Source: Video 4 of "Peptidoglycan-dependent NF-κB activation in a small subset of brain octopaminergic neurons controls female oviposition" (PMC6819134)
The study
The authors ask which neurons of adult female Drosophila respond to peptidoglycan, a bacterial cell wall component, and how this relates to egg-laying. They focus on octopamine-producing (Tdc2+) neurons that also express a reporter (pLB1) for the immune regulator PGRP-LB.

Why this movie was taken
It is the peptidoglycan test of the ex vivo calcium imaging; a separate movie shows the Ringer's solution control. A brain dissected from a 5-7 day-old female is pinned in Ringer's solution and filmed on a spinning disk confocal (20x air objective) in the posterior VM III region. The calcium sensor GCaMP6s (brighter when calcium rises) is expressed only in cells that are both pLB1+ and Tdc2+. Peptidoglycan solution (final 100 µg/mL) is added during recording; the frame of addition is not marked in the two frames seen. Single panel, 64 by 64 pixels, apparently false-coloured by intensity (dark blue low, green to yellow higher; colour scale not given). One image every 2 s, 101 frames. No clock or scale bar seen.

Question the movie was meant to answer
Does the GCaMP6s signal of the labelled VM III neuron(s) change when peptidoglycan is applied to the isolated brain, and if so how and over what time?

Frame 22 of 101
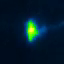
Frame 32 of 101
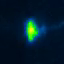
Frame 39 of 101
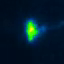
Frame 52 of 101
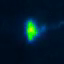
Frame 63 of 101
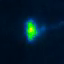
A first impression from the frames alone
A compact one-frame spot could be an inserted mark for peptidoglycan addition, which would place the first drop before the stimulus. A sharp, isolated spot with a dark surround appears in frame 43 (84 s) and is absent in the frames shown on either side. It has no haze like that around the cell, and it sits in an empty corner, where an author might place a mark. My notes favoured a particle, but an inserted mark is at least as plausible. If it marks addition, the drop at 38 to 46 s and the start of the second fall came before peptidoglycan, and only the loss from about 84 s to 110 s could be a response. That would turn much of the fall into spontaneous change, handling or defocus.

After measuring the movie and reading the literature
One-frame spot is no stimulus mark
A bright dot seen in one image of an isolated fly brain looks like a stray speck or camera hit rather than an author's mark, so it does not tell us when the bacterial material was added.

Untestable first: without the raw file or acquisition log, neither the cause of the spot nor the addition frame can be settled.

The question is when peptidoglycan reached this neuron. The first reader proposed that a bright dot in frame 43 marks the addition, which would make the sharp loss of calcium signal at 38-46 s pre-stimulus.

The dot is real: one event, in 1 of 101 frames of 1 of 4 movies. The 3 sister movies have none, and the same search recovered an injected copy of the dot 40 of 40 times in each.

It does not look like a mark. Its colour is close to a mid-grey intensity passed through the movie's own colour table and compression (45,183,144 simulated; 37,194,164 observed), unlike simulated white, yellow or cyan marks, and it is graded instead of flat. I infer a drifting speck or a camera hit; with a 200 ms exposure every 2 s, one appearance is unremarkable. Against this, its dark ring was not reproduced by my grey-spot simulations, and one compressed white mark came nearer. I leave 4% for a mark.

The neuron does nothing at frame 43: its slope is the same before and after. It falls in three episodes: frames 1-8 (-7%), abruptly at 20-24 (-11%), and gradually at 37-60 (-13%), with plateaus between. The Ringer's movie instead drifts up about 8%.

The paper does not give the addition frame. I favour a time just before frame 21, at about 65%. The averaged trace in Fig. 8E falls at once at its arrow, as this cell does only at 20-24. Posted movies seem trimmed: Video 2 steps at frame 49 although 70-100 baseline images are stated. By eye, Fig. 8D Before resembles early frames and After resembles frames from about 52. Several things count against me. Picking the step as the response is partly circular. The step is much larger than the 2-3% mean in Fig. 8F. Methods say around 40 images came first, and a larger, slower decline begins near frame 37. I give about 22% to addition near 37-43. Fig. 8E's time bar also disagrees with 2 s sampling. Slow drift of about 0.6 px means some defocus is possible.

Conclusion: the spot is an artefact with no timing value (about 95%). The reader's worry about chronology is not refuted, but the spot gives it no support.

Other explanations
(1) Author's mark for addition: about 4%. Against: simulated white (246-255,255,255), yellow (226-234,244-255,112-126) and cyan (14-82,219-255,229-244) marks do not match; a flat teal mark gives a flat block; 0 of 3 sister movies have one; no mark is mentioned in the legends or Methods passages read. For: the ring, and a frame number near the Methods' 'around 40 measurements (before application)'.
The chronology is a separate question, resting on 1 movie with no log:
(2) Addition just before frame 21: about 65%. For: the only abrupt fall is at frames 20-24, and the Fig. 8E average falls at once at its arrow; Video 2 seems trimmed, with its large field step at frame 49 although 70-100 baseline images are stated, and its 102 frames match the plotted window and arrow of Fig. 8B. Against: choosing the step as the response is partly circular; the step is far larger than the 2-3% average fall of Fig. 8F; a fall of 7% was already under way in frames 1-8.
(3) Addition near frames 37-43, unrelated to the spot, so the 38-46 s drop was pre-stimulus: about 22%. For: literal Methods, and a renewed decline from about frame 37 that is larger in total (-13.1) than the step. Against: it is gradual, and the Fig. 8D 'Before' colour fits earlier windows.
(4) Another time: about 13%.
(5) Defocus or drift contributes to the fall: not excluded. Drift builds slowly to about 0.6 px (0.02 px at 17-20, 0.18 at 25-28 vertically), with no jump at 43.
(6) Peptidoglycan debris carried in by the addition is a form of the speck reading; untestable here.

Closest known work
Nearest, opened: PMC6819134 (source): same experiment, reports the persistent ex vivo fall; says nothing of the spot. PMC5365318 (opened by keyword; only reference-list hits): the preceding peptidoglycan and egg-laying paper; no calcium imaging in the passages returned. Not opened, abstracts only: PMC10641068, natural cosmic-ray flux about 1 per cm2 per min, used for the rough rate; PMC8001219, particle hits on camera sensors. What is left as new: nothing biological; only that this spot is not usable as a time mark.

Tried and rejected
Spot search in Videos 1-3, with injected positive controls: none found. Change in the neuron at frame 43: none. Image jump at frame 43: none, positions at 38-41 and 43-46 agree within about 0.05 px. Reproducing the dark ring by upsampling or compression: failed in most settings. My first averaged panels lacked the mirror flip; redone in a check. Matching Fig. 8D by numbers was not possible, because scripts had no access to the figure pixels.

